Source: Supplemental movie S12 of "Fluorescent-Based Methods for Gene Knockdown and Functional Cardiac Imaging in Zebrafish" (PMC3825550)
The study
The authors inject zebrafish eggs (poorly pigmented nacre line) at the 1-4-cell stage with a morpholino (MO) against cardiac troponin T (tnnt2a), together with a control MO carrying the red fluorophore lissamine. The lissamine fluorescence intensity of each living embryo is used to estimate how much MO it received. They then examine the heart.

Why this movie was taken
It is one of a set comparing embryos given control MO or tnnt2a-MO2 (which blocks translation), each with low, intermediate or high lissamine signal. This embryo received the higher dose used, 10 µM tnnt2a-MO2, and has high lissamine signal. It is filmed live at 60 h post-fertilization, focused on the pericardial area. Single grey-scale panel, bright field on an inverted microscope; no fluorescent marker is shown. 112 frames; no clock or scale bar is visible in the frames supplied. The paper gives about 20 frames per second for its Bodipy-ceramide heart recordings; whether this applies here is not stated.

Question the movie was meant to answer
What do the form and motion of the heart look like in an embryo with this treatment and lissamine level?

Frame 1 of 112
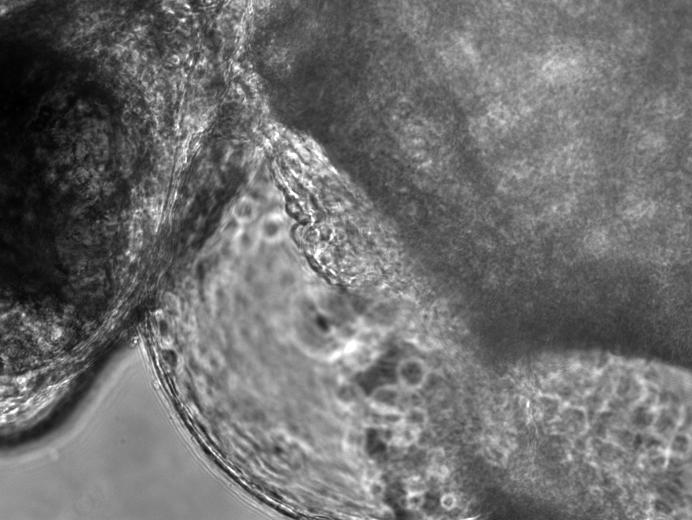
This is the heart region of a living zebrafish embryo at 60 h, lying between the dark head and eye and the opaque yolk. Normally, by this age blood enters the atrium from the yolk side, passes to the ventricle and leaves by the outflow tract toward the gills and head, driven by rhythmic contraction inside a slim pericardial sac. Each beat needs cardiac troponin T, which anchors the troponin complex to tropomyosin so that calcium can switch on the thin filaments. From other work, embryos lacking Tnnt2a fail to assemble proper sarcomeres and have silent hearts, yet survive for days because oxygen diffuses in through the skin. The experiment asks whether a high morpholino dose, inferred from lissamine, produces that state here.

The pericardial cavity already looks swollen: a broad, clear space bulges outward beneath a thin, taut body wall, consistent with oedema from failed circulation. A narrow, cell-rich band with a scalloped edge runs from the head–yolk junction along the yolk; it is probably the stretched heart, though dorsal pericardial tissue is possible, and no plump, looped chambers are evident. Rounded cells near the yolk may be pooled blood cells. One frame cannot show whether anything contracts; the following frames must test that.

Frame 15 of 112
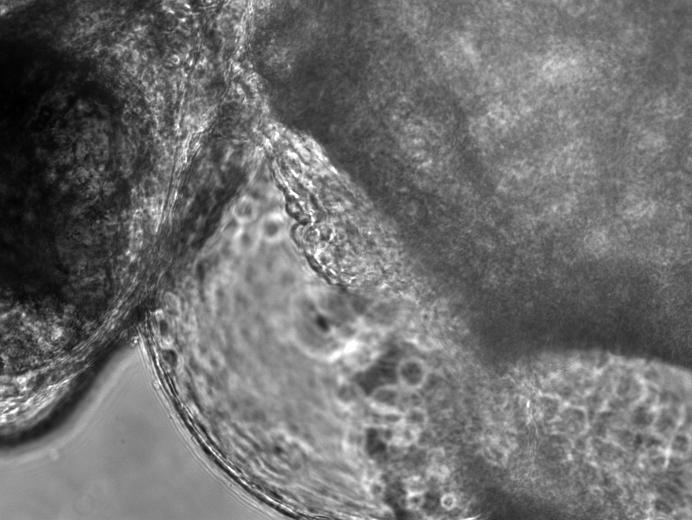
The presumed heart makes no contraction that the eye can see over this interval. The scalloped margin of the band keeps its outline, with no visible shortening or travelling wave, and the nearby pericardial wall is not tugged. The rounded cells near the yolk also hold their places, so there is no sign of blood being pushed past them. If the movie runs at about 20 frames per second, which is not stated, this stretch lasts roughly 0.7 s. Control-morpholino embryos of the same series beat visibly about once every 9 to 10 frames, so a normal heart would have completed at least one cycle.

The band does shift very slightly, toward the cavity near frame 4 and back toward the yolk near frame 11, by less than one hundredth of a cell's width. One swing could be chance, so it matters whether it repeats.

The lack of visible force fits a block at the thin filament: without troponin T, calcium cannot be turned into contraction. In other work, tnnt2a-deficient hearts still show calcium transients without beating (PMC11118826), so a still wall need not mean electrical silence.

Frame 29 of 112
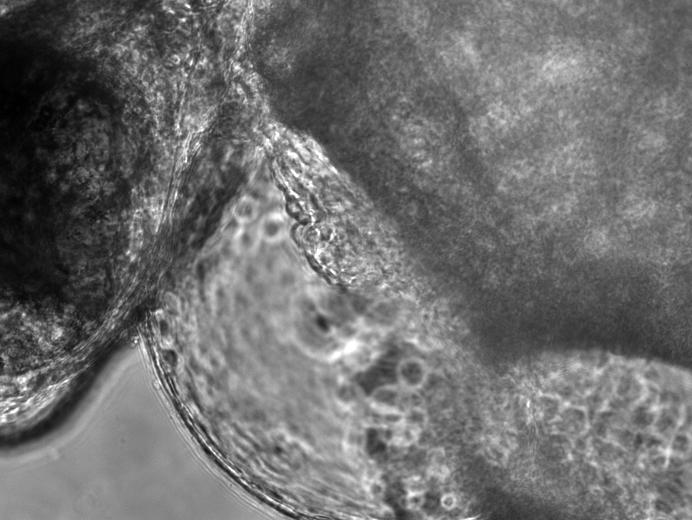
The presumed heart still shows no contraction to the eye, but its faint swing repeats. The band leans toward the cavity near frame 17, back toward the yolk near frame 23 and then toward the cavity again, about 13 frames after the previous lean, while the head and pericardial wall do not share the swing. This begins to look like a heart that is still being paced but can hardly shorten. At the unconfirmed 20 frames per second the record now totals about 1.4 s, or some three beats of the control embryos, none of which appears here at normal size.

The surroundings argue against a vigorous chamber just outside the focal plane: a beating heart would usually tug the pericardial wall or stir the fluid, yet the wall and the rounded cells at the cavity's narrow end and beside the yolk stay put. Those cells could be attached to the lining rather than be free blood cells, so their stillness is only weak evidence against flow. Loss of troponin T probably explains the lost force, and a persisting rhythm would make failed pacemaking the less likely alternative.

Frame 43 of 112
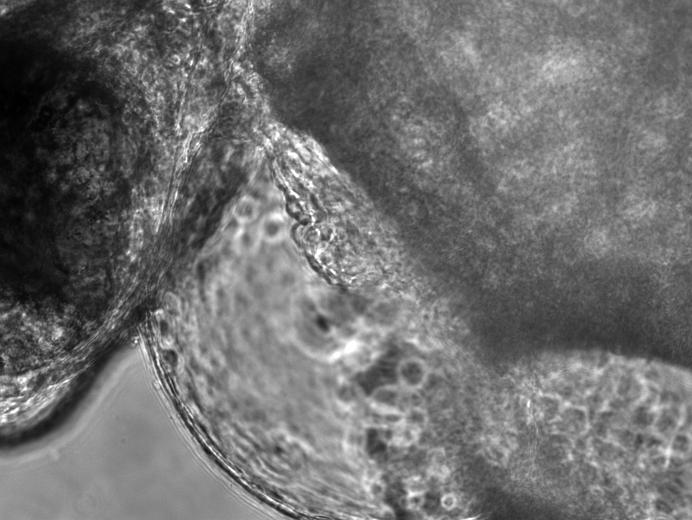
The band keeps rocking in a regular rhythm too small to see, which makes it much more likely that it is the heart. It leans toward the cavity near frames 30 and 42, continuing a spacing of 12 to 13 frames. Control-morpholino embryos of the series beat every 9 to 10 frames, so this rhythm is slower than theirs, by roughly a fifth to a third, though far from stopped. A slower rate is also known from tnnt2a morphants, whose atrial calcium transients come less often than in siblings (PMC11118826). To the eye the scalloped margin, its head-end attachment and the pericardial wall all keep their shape and position.

The swollen cavity does not change, as expected if oedema builds over hours while fluid is not cleared by a working circulation. The rest of the body in view is still. The embryo may be anaesthetised, which is not stated, but the control embryos beat strongly, so if they were handled the same way anaesthesia alone does not explain the lost force. That ties it more firmly to troponin T loss.

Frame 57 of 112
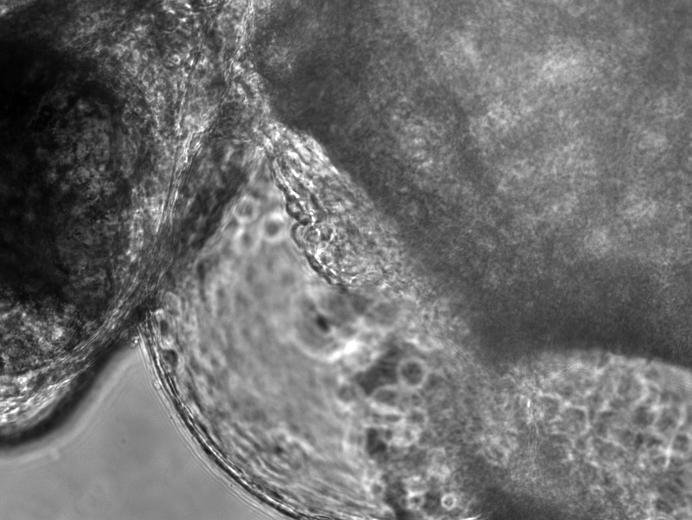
The heart wall quivers but does not beat. The band again leans slightly toward the yolk near frame 47 and toward the cavity near frame 54, mostly sideways to its own length and by less than one hundredth of a cell's width. The eye sees only a fixed scalloped margin, and the rounded cells at the cavity's narrow end keep their places. At the unconfirmed 20 frames per second the record now lasts about 2.8 s, or some six control beats.

A few working thin filaments could still produce such a tremor, so translation was probably blocked almost, but not quite, completely. The companion embryos given the same morpholino dose fit a graded loss of force: the low-lissamine heart shows plainly visible movement, roughly a hundred times larger than here, while the intermediate one also only quivers. In the authors' system lissamine signal was reported to fall as tnnt2a expression rises (PMC11118826, citing this study). It still only estimates the dose in this embryo and does not measure the protein left.

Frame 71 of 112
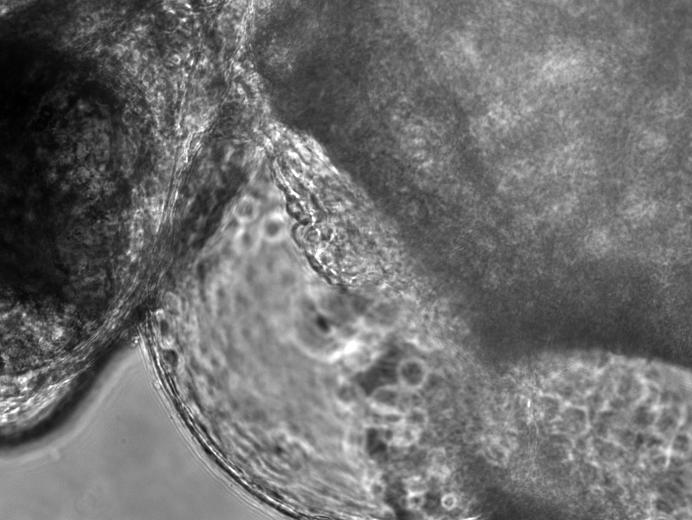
The heart keeps its faint rhythm, leaning toward the yolk near frame 61 and toward the cavity near frame 67, but still makes no visible stroke. The scalloped margin, its head-end attachment and the pericardial wall keep their shape and position, and the rounded cells at the cavity's narrow end do not drift. At the unconfirmed 20 frames per second the record now reaches about 3.5 s, or some seven to eight control beats. The rhythm is therefore neither very slow nor intermittent; what is missing is force.

The loss of force also bears on the heart's form. Contraction and blood flow normally help the chambers to take shape, but non-beating hearts do not all look alike. Tnnt2a mutants can have enlarged chambers (PMC6918781), whereas about a third of morphants have a misshapen atrium, probably because of pericardial oedema (PMC11118826). In the intermediate-lissamine companion a rounded, nearly still chamber survives in a swollen cavity. The flattened band here probably owes its shape to both lost beating and the pull of oedema. The movie shows only the end state, so it cannot tell how much each contributed.

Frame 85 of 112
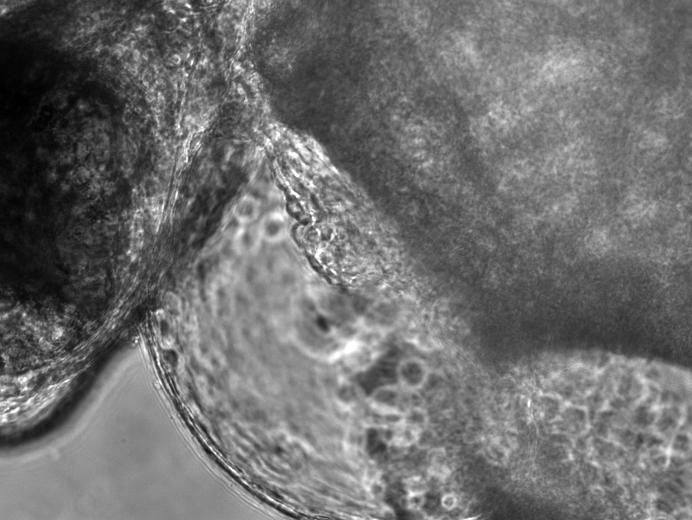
The heart goes on quivering without pumping: the band leans toward the yolk near frame 73 and toward the cavity near frame 80, yet nothing visible follows on the venous side. The scalloped margin and the pericardial wall keep their shape. The rounded cells beside the yolk, and the cobbled material along the yolk's lower edge, show no streaming or visible to-and-fro shift. At the unconfirmed 20 frames per second the record now lasts about 4.2 s, or some eight to nine control beats.

In normal embryos of this age, blood returns over the yolk through the common cardinal veins to the atrium, so a working heart would be expected to keep cells moving somewhere along that route. The stillness here is consistent with absent circulation: the residual movement is too weak to move blood. The veins cannot be identified with confidence, though, and the cobbled material may be yolk or its covering rather than blood. Loss of troponin T remains the likeliest cause, but this view shows only missing motion, not the missing protein.

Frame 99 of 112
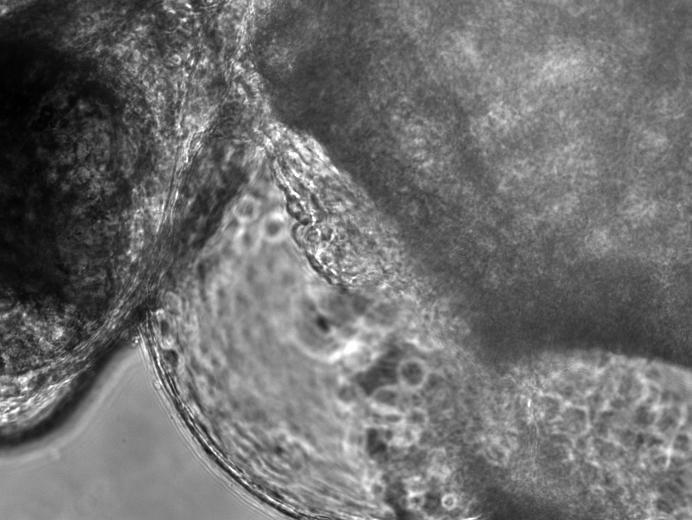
The heart still cannot beat visibly, but its regular quiver shows that it is alive. The band leans toward the yolk near frames 87 and 99, with a lean toward the cavity between them near frame 93. The pericardial wall and the nearby rounded cells keep their shape and position. At the unconfirmed 20 frames per second the record now reaches about 4.9 s, or some ten to eleven control beats.

A dying embryo would also have a heart without force, so tissue condition matters. A steady rhythm close to that of a living heart argues against death, as do the smooth, continuous body wall and the crisp outlines of the cells in the heart and along the pericardial lining. This embryo probably has an excitable heart whose muscle cannot generate useful force. A high morpholino dose can also cause non-specific oedema and slow the heart. Control-morpholino embryos at the same nominal dose beat strongly without this swollen cavity, which argues against simple injection toxicity. Rescue with tnnt2a mRNA that the morpholino cannot bind would test this further.

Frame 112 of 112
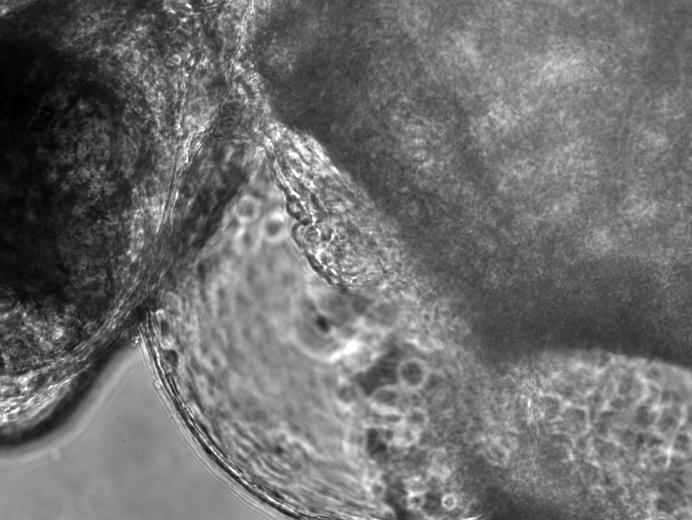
The heart ends the movie as it began, quivering in rhythm but making no visible contraction. The band leans toward the cavity once more near frame 106, the ninth such lean, and the average spacing over the movie is about 12.7 frames. The blurred, rounded tissue that projects into the cavity just beyond the band's yolk-side end does not share the rhythm, so it is unlikely to be a second chamber beating out of focus, although it could be a still part of the stretched heart. At the unconfirmed 20 frames per second, the whole record lasts about 5.6 s, or some eleven to twelve control beats, and this heart's rhythm would be about 1.6 per second.

The swing is small where the band joins the head and larger along its middle, and on average it comes about one frame earlier at the yolk-side end than at the head end. That order would suit the normal spread of excitation from venous to arterial pole, but a small mechanical delay could produce it too. For this embryo, the movie therefore shows a swollen pericardium, no recognisable looped chambers, no visible pumping or blood flow, and a residual rhythm. This probably reflects thin filaments that turn almost none of the calcium signal into force while pacemaking continues. Calcium or voltage imaging would confirm that.

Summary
In a normal zebrafish heart at 60 h, calcium acts through the troponin complex, which troponin T anchors to the thin filament. The resulting beat drives blood from the yolk side to the gills and head. In this embryo the heart made no contraction that the eye can see. From frame 1 to frame 112, about 5.6 s if the unconfirmed 20 frames per second applies, its scalloped margin and head-end attachment kept their shape, and the pericardial wall was not tugged. Rounded cells in the cavity and beside the yolk held their places, so no blood flow was evident. Yet the band is not motionless: it rocks sideways by less than one hundredth of a cell's width, nine times, about every 12.7 frames, and the surrounding tissue barely shares this. Control-morpholino embryos of the series beat visibly every 9 to 10 frames. The heart is therefore probably still paced, somewhat slowly, but almost without force. The pericardial cavity was already swollen at frame 1 and did not change; oedema probably built up over the preceding hours. The heart appears as a narrow band without recognisable looped chambers. Loss of troponin T probably explains this, since other work shows that tnnt2a morphants have arrested hearts with slower but continuing calcium transients (PMC11118826). The movie itself shows neither the protein nor electrical activity.

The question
The movie answers the question for motion: there is no visible beating or flow, only a regular residual quiver, present in every interval and with nearly the same period in both halves of the movie. Form is less certain. Every frame shows a swollen pericardium and a narrow band. The band's own rhythm makes its identity as heart much more likely, but part of the tissue is out of focus. Companion embryos given the same morpholino dose fit a graded effect, with plainly visible movement at low lissamine signal and only a quiver at intermediate signal, while control-morpholino hearts beat strongly. With single embryos this supports dose dependence and specificity but does not establish them.

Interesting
The residual rhythm swings the band about one frame earlier at its yolk-side end than at its head end. This may be excitation spreading from the venous pole through muscle with a little working thin filament left, or a passive mechanical delay. Confidence is high that the rhythm is real and low for its direction of spread; calcium imaging combined with fast bright field would test both.

The scalloped margin suggests cells bulging individually from the heart. Rounded cardiomyocytes lacking organised sarcomeres are the likelier reading: in other work, tnnt2a morphant hearts failed to acquire an epicardium even by 96 h (PMC4048602). Confidence is low; myocardial and epicardial reporters, with sarcomere staining, would distinguish them.

Rounded cells lie at the cavity's narrow end and stay put. In other zebrafish work, proepicardial clusters still form without a heartbeat, but their cells fail to move onto the heart and remain rounded (PMC4048602), so these could be stranded precursors. The main clusters there lie near the atrioventricular junction and venous pole, and these cells sit toward the head end, so pericardial lining or blood cells are equally possible. Confidence is low; tcf21 or wt1 reporters and a gata1 reporter, in beating and silent hearts, would test this.

Rounded cells of varied size cluster where the cavity meets the yolk, near the expected venous inlet. They may be blood stalled there because the heart provides no pumping, or yolk-surface cells. Confidence is low to moderate for stalled blood; gata1 and endothelial reporters would show whether they are erythrocytes and whether they lie inside a vessel.

